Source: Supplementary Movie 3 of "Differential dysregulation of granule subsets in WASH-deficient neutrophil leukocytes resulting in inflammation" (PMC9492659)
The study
The authors compare neutrophils from wild-type mice with neutrophils from mice lacking WASH in blood-forming cells, to test what WASH does in actin remodelling, granule trafficking and secretion. WASH promotes branched actin assembly through the Arp2/3 complex.

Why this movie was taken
It is the wild-type half of a pair on actin remodelling in living cells; the companion movie shows WASH-deficient cells. Mouse bone-marrow neutrophils were transfected with YFP-actin (shown in green; brighter means more labelled actin near the glass) and placed in glass-bottom dishes. No stimulus is mentioned for this movie. Imaging is TIRF microscopy, which lights only a thin layer of the cell next to the coverslip (about 100 nm in standard mode). Single panel, one colour. The clock, read as min:s, runs from 00:00 to 01:00, about one frame per second, 300 ms exposure, playback 7 fps. Scale bar 5 µm.

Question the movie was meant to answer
How do the actin signal and the outline of a wild-type neutrophil near the glass behave over one minute?

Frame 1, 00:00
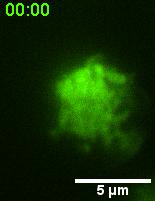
This wild-type neutrophil is resting on glass with its cortical actin already arranged unevenly. Neutrophils crawl and change shape by turning over a thin actin network beneath the membrane: Arp2/3 grows branches off existing filaments, their growing ends push the membrane outward, and disassembly with myosin contraction pulls it back, all within seconds. WASH is one activator of Arp2/3. In other cells it works mainly on endosomes, where branched actin helps sort and move membrane cargo, so any effect on the cortex could be direct or come through trafficking. This cell, with WASH intact, sets the baseline for how quickly actin and cell outline remodel without an added stimulus.

YFP-actin is concentrated along one side of the roughly 5–6 µm contact area, with a short arm reaching out beside it, while the rest of the footprint is dimmer and ends in ragged, faint projections. The cell therefore looks polarised, and the actin-rich side is probably where it is protruding or adhering most. A single frame cannot tell a growing front from a contracting region, and because YFP-actin also labels monomers and TIRF favours membrane pressed to the glass, tighter contact could account for part of the brightness.

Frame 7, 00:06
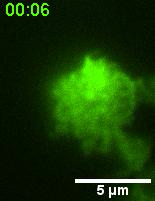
The neutrophil is widening its contact with the glass, most of all along one flank, while a dense actin focus builds within its cortical band. Its actin footprint grows by roughly a third in 6 s. The short arm widens, and the cleft between it and the fainter projections fills over about 5 s, leaving a smooth, thinly rimmed edge up to about 1 µm further out; the outer flank gains a more modest 0.3–0.4 µm. That pace suits branched-actin growth pushing out a thin sheet, though membrane settling onto the glass would also bring actin into the TIRF layer. A dim lobe below also lengthens and brightens, and a faint arc beyond the flank moves outward and becomes a dim patch meeting the cell, perhaps the rim of another sheet touching down, or a neighbour.

Meanwhile part of the broad band brightens into a compact cluster with a small pointed tip, mostly in the last 2 s, yet the band's outer end stays about as bright as at the start. The focus therefore seems to gain actin by local assembly or closer contact more than by draining the band, although myosin-driven gathering from nearby remains possible. The earlier guess that the actin-rich side protrudes most looks wrong: the dimmer flank advanced further.

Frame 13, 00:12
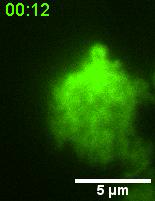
The neutrophil is now pushing out a blunt knob from its actin focus while the far end also spreads, so its footprint lengthens at both ends. The pointed tip rounds into a knob about 1 µm wide and advances roughly 0.8–0.9 µm in 6 s, a pace compatible with actin-driven protrusion. A necked, relatively dim knob is evident by 00:10, then brightens. It could be a small pseudopod driven by branched actin, or a pressure-driven bleb whose cortex is rebuilding; settling onto the glass could mimic either.

Behind it, the focus first loosens and dims, then from 00:10 rebuilds into a broad, dense cap extending along the adjoining shoulder. That reversal suggests rapid redistribution or reassembly, though closer contact remains possible. The opposite lobe fills in and advances about 0.6 µm, while the smooth flank rim loses definition. Dismissing protrusion at the actin-rich side was premature: its activity probably alternates with the flank's.

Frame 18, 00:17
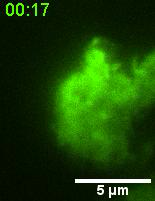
The neutrophil is consolidating its knob into a dense, actin-filled protrusion while the actin cap behind it thins out. The knob's dim core fills and its neck thickens by 00:15, then actin forms a stout column reaching back into the cell body. Its outer limit gains only about 0.3–0.4 µm, slower than before, as the distal part narrows to a faint tip by 00:16. Filling after outgrowth fits either a bleb rebuilding its cortex or a pseudopod reinforced by branched actin; the narrow tip could be fresh outgrowth or a collapsing end.

Actin also redistributes along the adjoining shoulder: a dim gap opens inside it, its outer edge draws in slightly, by about 0.2 µm, and the notch below fills, probably through local spreading or contact. At the other end the dim side lobe that had lengthened earlier fades almost completely, so that contact was temporary.

From about 00:14 a ragged, actin-rich sheet comes in from beyond the recorded field, extends toward the opposite flank and meets it by 00:17. Its entry from outside favours a neighbour's protrusion, or a raised part of this cell touching down, over simple edge growth; with its origin out of view, the two cannot be told apart.

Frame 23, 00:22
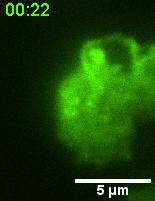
The neutrophil is throwing out a rounded, thin-rimmed extension beside its knob. A faint actin line appears at 00:19, and by 00:20 an arc spans from the knob's narrow tip to the ragged sheet. Its side nearest the sheet then thickens, enclosing a dim area about 1.6 µm wide. The arc emerges along most of its length within 1–2 s, which fits a pressure-driven bleb gaining a cortex, or a ruffle or cup whose rim comes down onto glass. Branched actin could build either rim; the dim interior may be actin-poor or simply raised above the TIRF layer.

The tip becomes part of this rim, so fresh outgrowth now looks likelier than collapse. The arc's continuity with the sheet also weakens the case for a neighbour, though two touching cells remain possible.

Behind the rim, actin condenses into a focus inside the knob while its column thins and the shoulder resolves into patches, probably through local disassembly and regrouping. The sheet merges more broadly with the flank, and the opposite lobe's margin becomes jagged.

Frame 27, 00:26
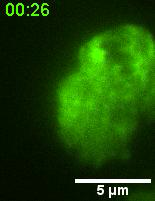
The neutrophil is joining its separate extensions into one broad, domed front. Actin first fills the notch between the arc and the ragged sheet, giving them a continuous margin by 00:24. The crest then pushes out about 0.6 µm, mostly in the last 2 s. Continued advance with actin spreading inside the rim suits a branched-actin sheet, or a ruffle settling onto glass, better than a bleb that simply rebuilds its cortex and retracts. Still, bleb expansion or renewed contact could contribute. The shared outline also favours the arc and sheet belonging to one cell.

The dim area narrows and fills mainly from the sheet side, as expected if actin assembles inward from there or raised membrane descends into the TIRF layer. Meanwhile the knob's focus stays put, so a persistent dense structure sits beside fast-changing cortex. The lower flank also advances slightly around a faint new patch, while the opposite lobe barely moves, leaving the domed end as the dominant front.

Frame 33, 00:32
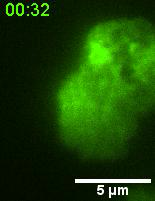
The neutrophil is slowing its domed front at the crest but still broadening it on the knob side, while actin concentrates at the base of the former knob. The crest gains about 0.3 µm, nearly all by 00:28, and then its rim dims, most strongly toward the sheet. The margin between knob and crest pushes out a further 0.5–0.7 µm, rounding off that shoulder. From 00:29 the focus grows from roughly 1.0 to 1.4 µm wide, mainly inward, while the outer edge just beside it slips in by only 0.1–0.3 µm. Because actin builds up next to a margin that is largely advancing or holding, new branching, or an adhesive, tightly pressed patch, explains it at least as well as contraction.

The front's interior does not keep filling as the last note implied: a second actin-poor pocket opens behind the first by 00:28 and sharpens, and a small actin spot persists nearby from about 00:29. The pockets could be arched membrane, a vacuole or locally disassembled cortex; a gap between two cells is also possible.

The opposite lobe loses its jagged projections and withdraws about 0.3–0.4 µm, and the lower-flank patch fades, so that end now behaves more like a rear.

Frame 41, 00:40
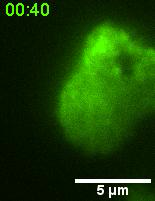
The neutrophil is giving up the sheet side of its dome and is left with a narrower, actin-rich tip. The already dimming sheet side fades largely where it stands, mostly between 00:33 and 00:36, until the visible edge is a sharper margin about 1.4 µm nearer the body; that inner margin hardly moves meanwhile. Fading in place makes network disassembly or membrane lifting off the glass likelier than inward pulling. A lifetime of about 15 s makes the dome a transient excursion, not the lasting front suggested at 00:26. Blebs in other cells are typically drawn back over 1–2 min (PMC4632591), so a ruffle or sheet fits somewhat better.

Behind it, an actin strand links the crest to the sheet by 00:36, apparently taking in the earlier spot, as though a new cortex were forming at the new edge. The large focus keeps growing, to about 1.9 µm wide by 00:36, and the flank beside it bulges out about 0.2 µm. Only after about 00:38 does it shrink and redistribute toward the tip and along the outer flank, so its gathering was reversible.

The pockets become one enclosed hollow that widens to about 1 µm; an intercellular gap remains possible. The opposite end rounds and withdraws another 0.3 µm or so, supporting a rear-like role.

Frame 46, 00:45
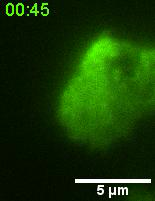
The neutrophil is now retracting nearly all round, and its remaining tip is losing actin as it draws back. The tip narrows to a faint spike at 00:42–00:44, and its outer limit slips back about 0.5 µm in all, mostly from 00:43 to 00:45. Actin lines the outer flank in an elongated band and then draws up into a blunt cap, but the actin signal across this front falls by about a quarter. The cap therefore looks like what remains as its surroundings empty, more than a new accumulation. Network disassembly probably leads, with myosin contraction helping to draw the edge in; membrane peeling off the glass would look similar.

The strand between crest and sheet fades steadily throughout, so the idea that a lasting new cortex was forming there looks wrong. The small actin spot beside the hollow, still distinct at 00:43, has nearly vanished two seconds later, while actin brightens on the hollow's sheet side. Local assembly and loss therefore proceed separately within a few micrometres.

The opposite end turns from round to ragged and withdraws another 0.3–0.5 µm, and the outer flank draws in by 0.1–0.4 µm. The whole footprint shrinks by roughly a tenth in 5 s, and no replacement front has emerged.

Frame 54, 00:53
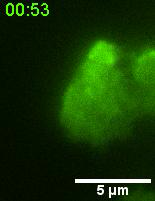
The neutrophil has stopped extending here and is left with a compact, rounded actin cap where its tip was. The last faint tip actin fades by about 00:48, taking the outer limit back roughly 0.3 µm. The elongated flank band then shortens into a cap about 1.7 µm across, sharply bounded from the dimmer column behind by 00:49–00:50 and moving little afterwards. Disassembly along the band, with some myosin-driven gathering, could produce this, as could tight contact at the cap. The cap does not gain actin as it rounds up: it holds steady until about 00:49–00:50 and then dims by roughly a tenth, so it is a short-lived remnant of the front and not clearly a stable structure. The outer flank meanwhile draws in another 0.2–0.3 µm.

The strand is lost by about 00:48, so the hollow becomes an open cleft, its base partly filling beside the body. Across it, the sheet rounds up and gains an actin-rich rim by 00:53. This makes a vacuole unlikely and revives the possibility of a neighbouring cell, although dim signal below still joins the two as lobes of one cell would. The opposite end changes little.

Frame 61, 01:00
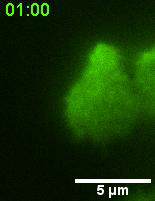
The neutrophil is dissolving its actin cap and evening out its cortex, ending the minute as a smooth, tapered cell with no new front. The cap goes on dimming and loses its sharp inner boundary by about 00:56, and by 00:58 cap and column grade into each other. The column behind dims only slightly, so the actin is mostly lost in place and not handed back along it. The cap's outer limit slips back only about 0.2 µm, which fits filament disassembly and relaxation of the network more than further pulling. Looser contact could contribute; bleaching alone would not dim the cap while leaving the cell body nearly unchanged.

The outline still shrinks slowly elsewhere: the outer flank draws in about 0.3–0.4 µm and the opposite end withdraws by a similar amount. The cleft side fills and bulges slightly toward the sheet, consistent with a small shift of cortex or contact to that side. A narrow dark cleft now separates two convex margins, which strengthens the case for a neighbouring cell, though they remain joined by dim signal below.

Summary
Neutrophils change shape by continually building and dismantling a thin cortical actin network. Arp2/3-driven branching can push membrane outward, while disassembly and myosin contraction can draw it back. Here, one wild-type cell on glass first spread and then shrank: its actin footprint, including the adjoining sheet, roughly doubled from about 22 to 46 µm² by 00:27–00:30 and fell back to about 30 µm² by 01:00. It began with an uneven actin band (00:00), in which a focus formed and gave rise to a knob that filled with actin by 00:17. From 00:19 a thin-rimmed arc appeared beside the knob and, by 00:26, joined an incoming sheet in a broad dome about 2 µm beyond the starting edge. The dome slowed, and its sheet side then faded largely in place, mostly between 00:33 and 00:36. The remaining tip withdrew as its actin dwindled to a compact cap (00:45–00:53), which lost its boundary by 00:58, leaving a smooth, tapered cell at 01:00. The opposite end spread until about 00:14, largely held until 00:24, then withdrew roughly 1.5 µm to near its starting position. The cell body stayed nearly in place, so the minute looks like spreading and retreat, not sustained crawling. Which molecules drove each step is inferred, since only actin was labelled.

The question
The movie answers this partly. Actin near the glass is uneven and short-lived: bands and caps form and disperse within seconds, and even the longest-lasting focus, inside the knob, lasts only about 20–25 s (00:18–00:43). The outline is equally changeable, with a knob and dome extending by 00:26, general retraction by 00:45 and a smoother edge at 01:00. Bright actin does not reliably mark advance: the arc that opened the dome was thin and dim, while the brightest focus kept growing as the dome slowed. The movie cannot separate assembly from closer contact, overall dimming may include bleaching, and the dome may include a second cell, because the sheet runs out of the recorded field. In the companion movie a WASH-deficient cell keeps its footprint area within about 10% while dimming, but one cell of each kind cannot show what WASH contributes; that needs many cells.

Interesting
First, the dome rose as a thin rim around actin-poor pockets (00:20–00:32). Neutrophil-like HL-60 cells build free-standing actin sheets and touch glass unevenly, along moving lines of contact (PMC5614560), so the rim may be the edge of such a sheet coming down; a bleb or cup remains possible. I am fairly sure it was transient, unsure of its type. A membrane dye with simultaneous TIRF and volume imaging, plus Arp2/3 or myosin inhibition, would help distinguish them.

Second, the focus at the former knob's base grew from about 1.1 to 2.4 µm² (00:29–00:38) beside a margin that was mostly advancing or holding, and shrank as the tip withdrew (00:40–00:45). It may anchor the front, so that its loss lets the edge retreat, or it may be a contracting network that later disassembles. I am fairly sure of the order, unsure of the cause. Co-imaging myosin II, Arp2/3 and an adhesion marker, with and without blebbistatin, would test it.

Third, the arc appeared about 2 s after the sheet met the flank (00:17–00:19), and a cleft later separated the two. If the sheet belongs to a neighbour, contact may trigger protrusion. A dim patch had already touched this flank from about 00:05 without such a response, so my confidence is low. Differently labelled cells, a wider field and isolated controls would test it.

